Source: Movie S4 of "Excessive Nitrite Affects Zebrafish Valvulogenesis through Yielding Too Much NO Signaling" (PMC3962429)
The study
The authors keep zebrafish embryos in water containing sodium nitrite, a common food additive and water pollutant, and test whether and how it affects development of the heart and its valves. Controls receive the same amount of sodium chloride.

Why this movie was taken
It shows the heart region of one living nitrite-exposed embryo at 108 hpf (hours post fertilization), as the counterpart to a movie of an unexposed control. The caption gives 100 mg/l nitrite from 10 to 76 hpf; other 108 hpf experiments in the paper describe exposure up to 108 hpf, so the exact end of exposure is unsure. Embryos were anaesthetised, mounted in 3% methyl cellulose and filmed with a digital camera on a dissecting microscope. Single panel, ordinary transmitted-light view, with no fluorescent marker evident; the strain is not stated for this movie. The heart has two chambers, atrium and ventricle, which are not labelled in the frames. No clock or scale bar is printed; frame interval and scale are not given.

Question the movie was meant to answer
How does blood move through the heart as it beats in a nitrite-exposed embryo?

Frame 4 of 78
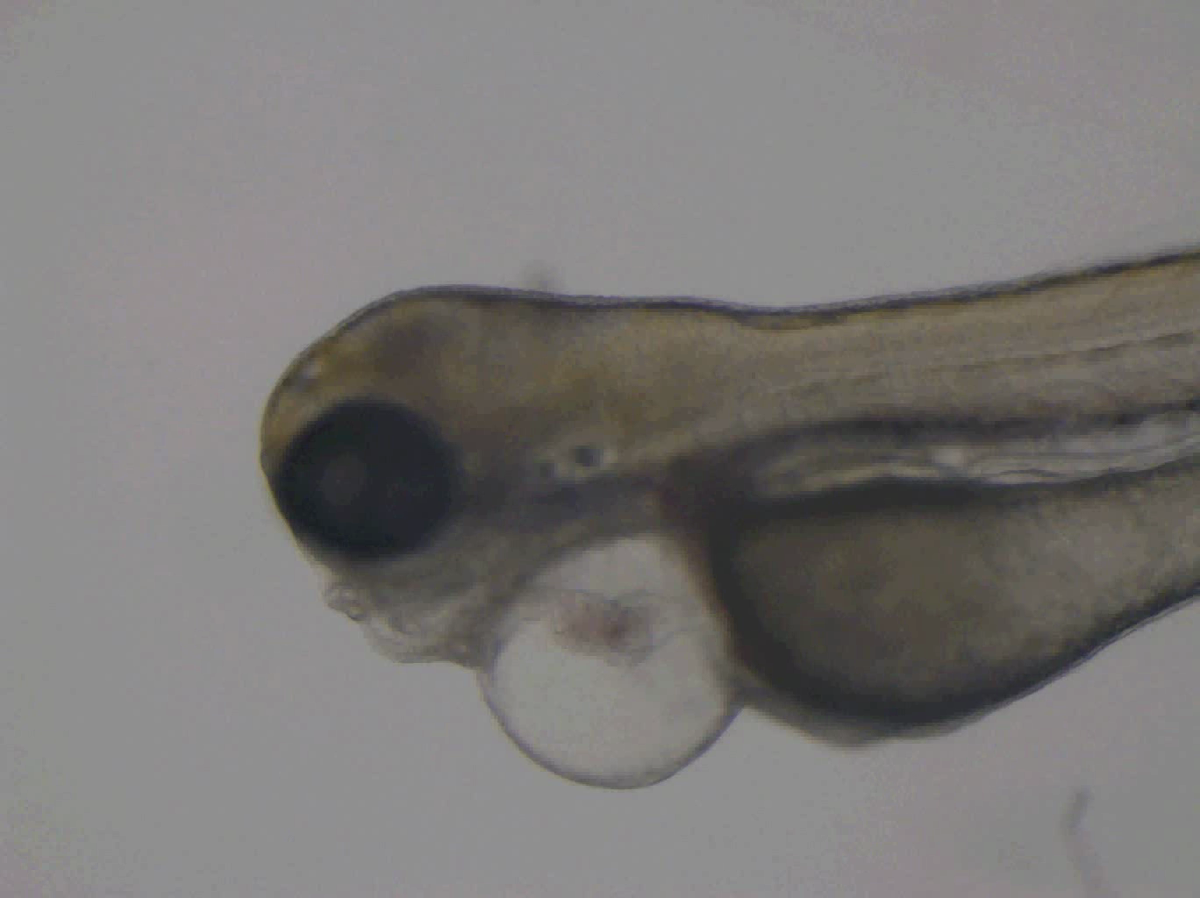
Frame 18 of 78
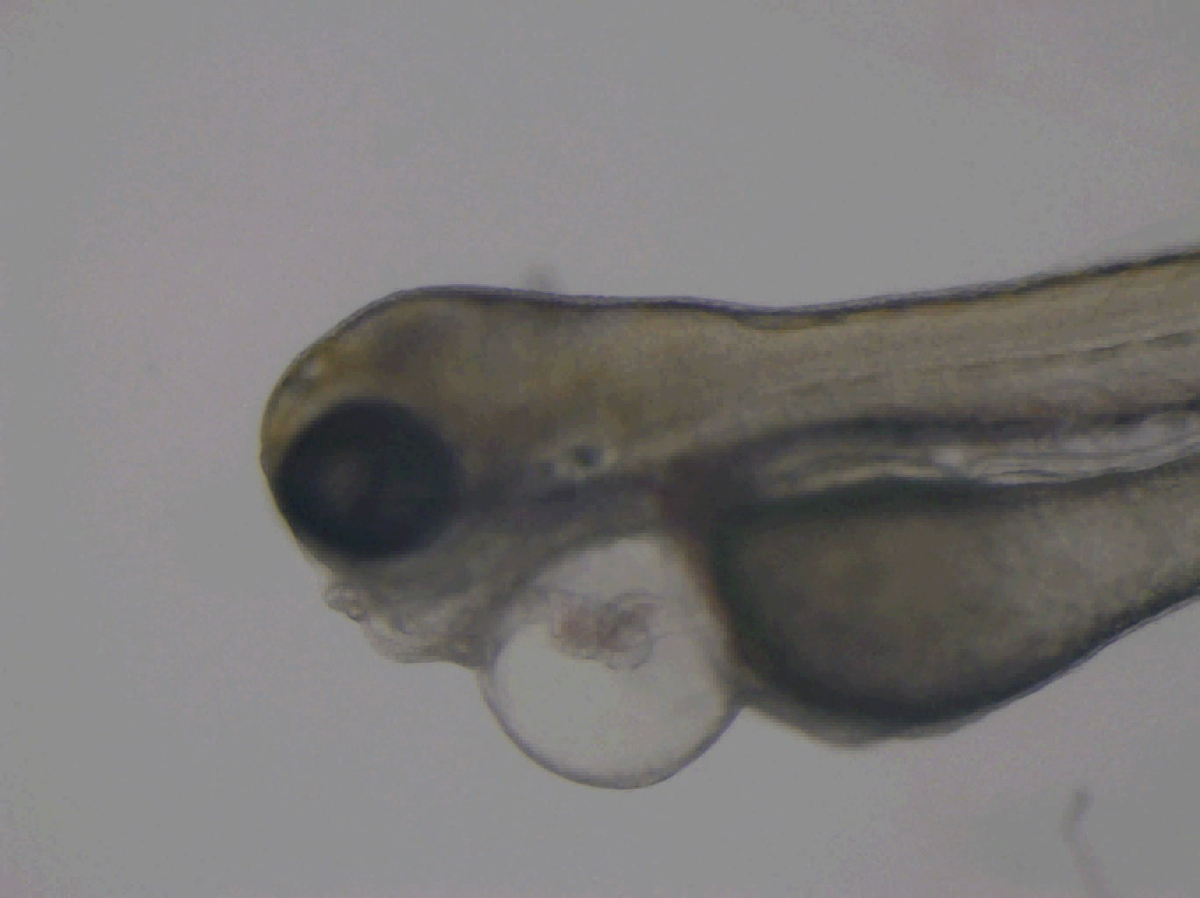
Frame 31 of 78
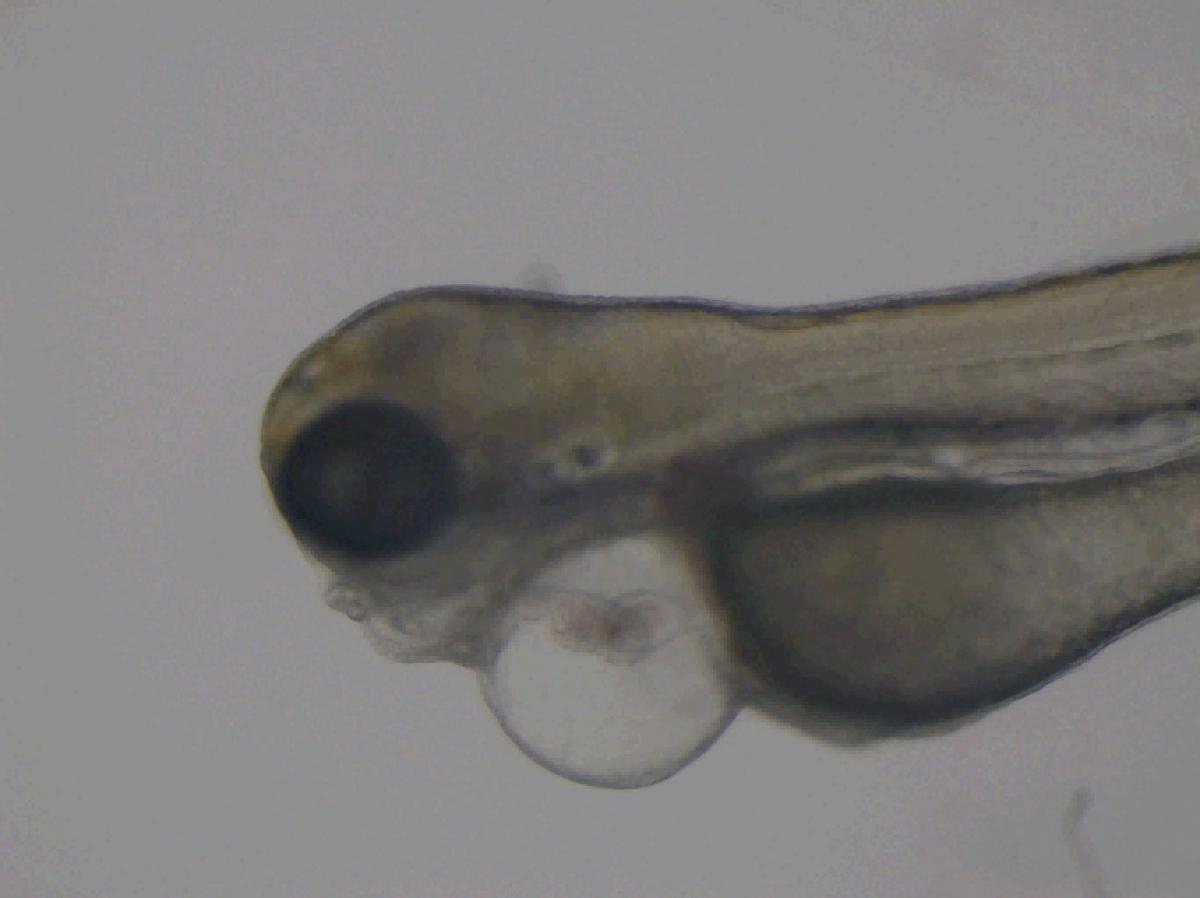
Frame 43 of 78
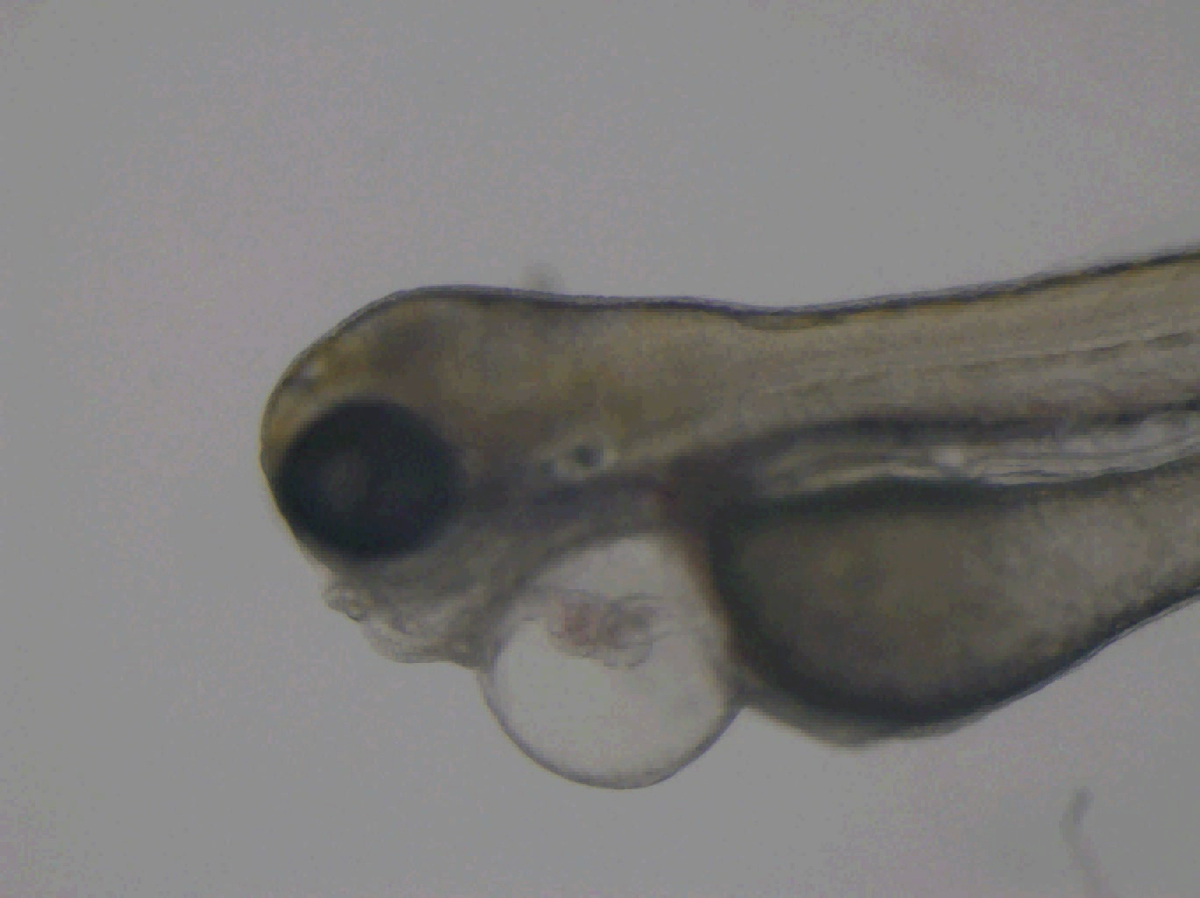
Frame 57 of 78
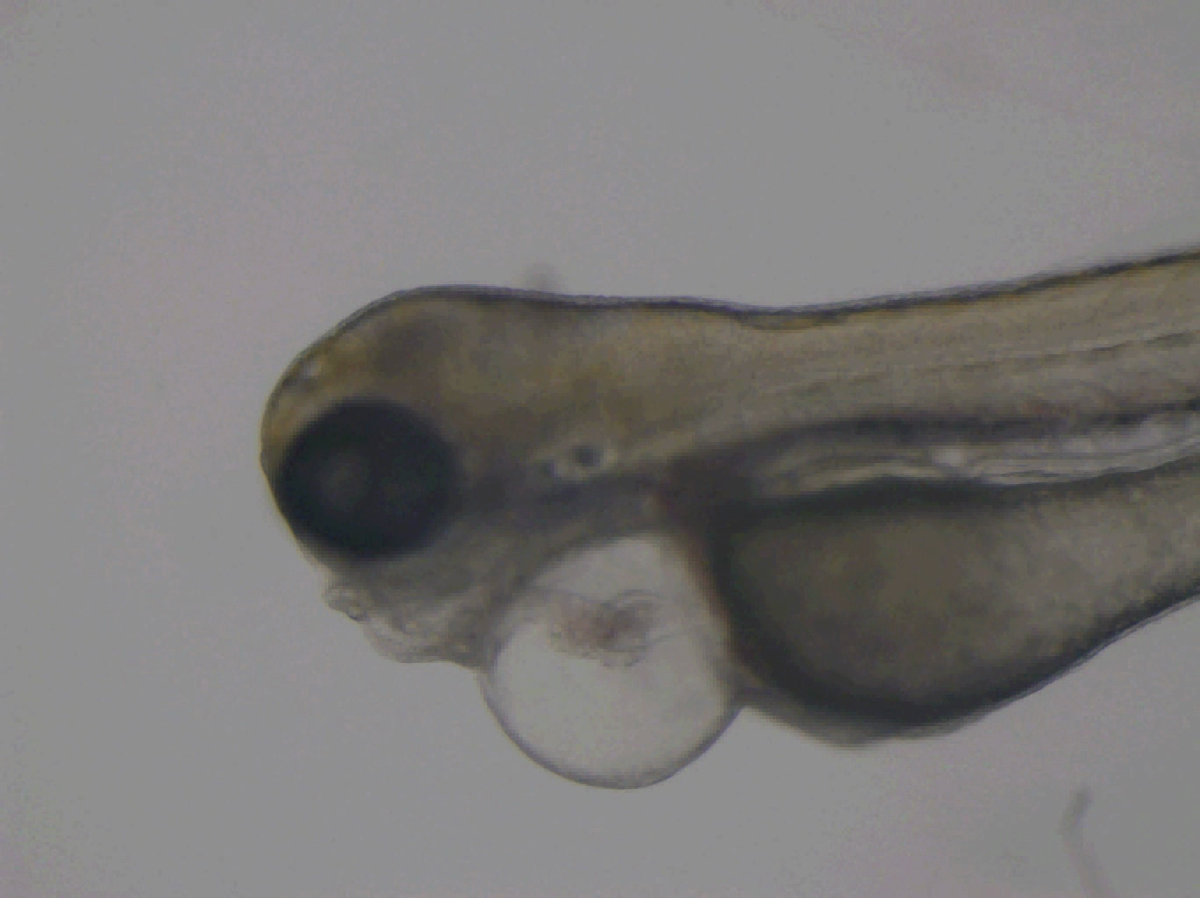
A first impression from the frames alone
The heart's lower wall moves outward as its middle loses blood, so the abrupt step may be recoil rather than atrial contraction. Seen: in the kymograph, each abrupt paling of the middle comes with a downward step of the heart's lower edge and a brief clearing at its upper edge, and the lower edge then creeps back up as the middle darkens. Inference: an atrium squeezing blood out should draw its wall inward. The opposite movement fits either the whole heart swinging, or a slow contraction that concentrates the cells and then springs open and spreads them. The second reading would reverse the phase labels in the notes and weaken the case for atrioventricular backflow. One sampled line cannot separate swinging from widening.

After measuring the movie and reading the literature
Heart wall's outward jump fits normal atrial beat
In one nitrite-exposed zebrafish heart the lower wall does jump outward on every measured beat (8 of 8), but at that moment the rear chamber shifts downward without growing while blood passes into a swelling front chamber, before the outflow pulse, so it looks like ordinary atrial pumping, not elastic recoil.

A chamber that squeezes should draw its wall in. The first reader saw the lower wall of a nitrite-exposed heart jump outward as the middle paled, and proposed elastic recoil after a slow contraction. No contraction marker exists in this movie, so contraction itself is inferred, and one measurement goes the reader's way: the rear chamber's height rises by about 1.3 pixels across the step in 8 of 8 beats, after falling 5.1 pixels in 9 of 9 beats before it. Its projected area falls by only 1.7%.

The jump is real. With four duplicated frames removed and the beats aligned, the lower edge on the reader's line steps down in 8 of 8 beats while the pericardial edge stays still. It is one or two native pixels.

The reader's line runs along the junction of two chambers. Outlining both changes the picture. At the step the rear chamber's upper wall moves inward in 8 of 8 beats, and its area falls in 7 of 8; the front chamber grows in 8 of 8. Absorbance leaves the rear chamber and enters the front one in 8 of 8, in nearly equal amounts (-133 and +135). Recoil inside one chamber would enlarge it and keep its cells there.

Timing labels the phases independently. Later in each beat the front chamber shrinks and absorbance at the head-side exit rises, both in 8 of 8, about 0.3 cycle after the step. That is ventricular ejection, so the step precedes it, as atrial emptying should. The control's blood crosses just as abruptly. Early ventricular suction is not fully excluded at nine frames per beat.

The reader's refutation test is mostly met: the shift is displacement, and the rear outline shrinks slightly. The phase labels are therefore not reversed, and the case for backflow is not weakened. During ventricular contraction the front chamber loses absorbance and the rear gains it, each in 8 of 8 beats (-71 and +53). This fits the authors' backflow, but venous refilling was not separated.

In the one control the lower wall moves up at filling. Oedema or view could explain the difference; one embryo each cannot tell.

The source paper reports retrograde flow but no wall motion in the text and figures examined. Forward flow in atrial systole and movement of the AV junction are established (PMC3751826; PMC2773122). For this embryo, the finding is ordinary cardiac mechanics.

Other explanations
Slow contraction that concentrates cells, then recoil that spreads them (the reader's reading): about 5%. For: lower wall moves out 8 of 8; posterior height falls 5.1 px in 9 of 9 beats before the step and regains 1.3 px in 8 of 8. Against: posterior area does not grow (down in 7 of 8), its upper wall moves in 8 of 8, the cells appear in the other chamber 8 of 8, and the outflow pulse follows the step.

Rigid swing of the whole heart without filling: about 3%. For: three of four walls move down. Against: the anterior upper wall has no consistent move (down in 4 of 8), the anterior chamber gets taller 8 of 8, and blood is redistributed 8 of 8.

Early passive ventricular suction instead of atrial systole: about 4%. For: ventricular expansion is the larger size change; posterior area change is small. Against: the dorsal posterior wall moves in before filling peaks (phase 0.36 against 0.42), and no separate later filling step was seen before ejection. Sampling of about 9 frames per beat makes this test weak.

Camera or compression artefact: under 1%. Still pericardium, 8 of 8 beats, duplicates removed.

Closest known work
PMC3751826 (opened by passages), the nearest: zebrafish wall-motion flow models from 20-30 to 110-120 hpf. Same: atrial systole drives forward flow, ventricular contraction can drive reversal, and the AV canal moves during the cycle. Differs: no nitrite, fluorescent endocardium.

PMC2773122 (opened by passages): reversing AV flow before valves form; the measuring region was moved with the valve plane, so cyclic displacement of the junction is already recognised. Differs: earlier stages, high-speed imaging, no nitrite.

PMC6831700 (not opened, abstract only): valve ablation in larvae increases retrograde AV flow.

Left as new: only the direction difference of the lower wall between one nitrite and one control embryo, which is untested.

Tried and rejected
First gradient trackers jumped between pixel steps; replaced by smoothed soft-peak trackers. Posterior width was unreliable (R2 0.40), so area was taken from flow-carried outlines with synthetic controls and repeated per beat. Fixed-box absorbance did not balance; wall-following outlines did. The inflow strip varied only about 2% (410-420), so it cannot settle how much refilling is venous. No beats-per-minute figure: the frame interval is unknown.

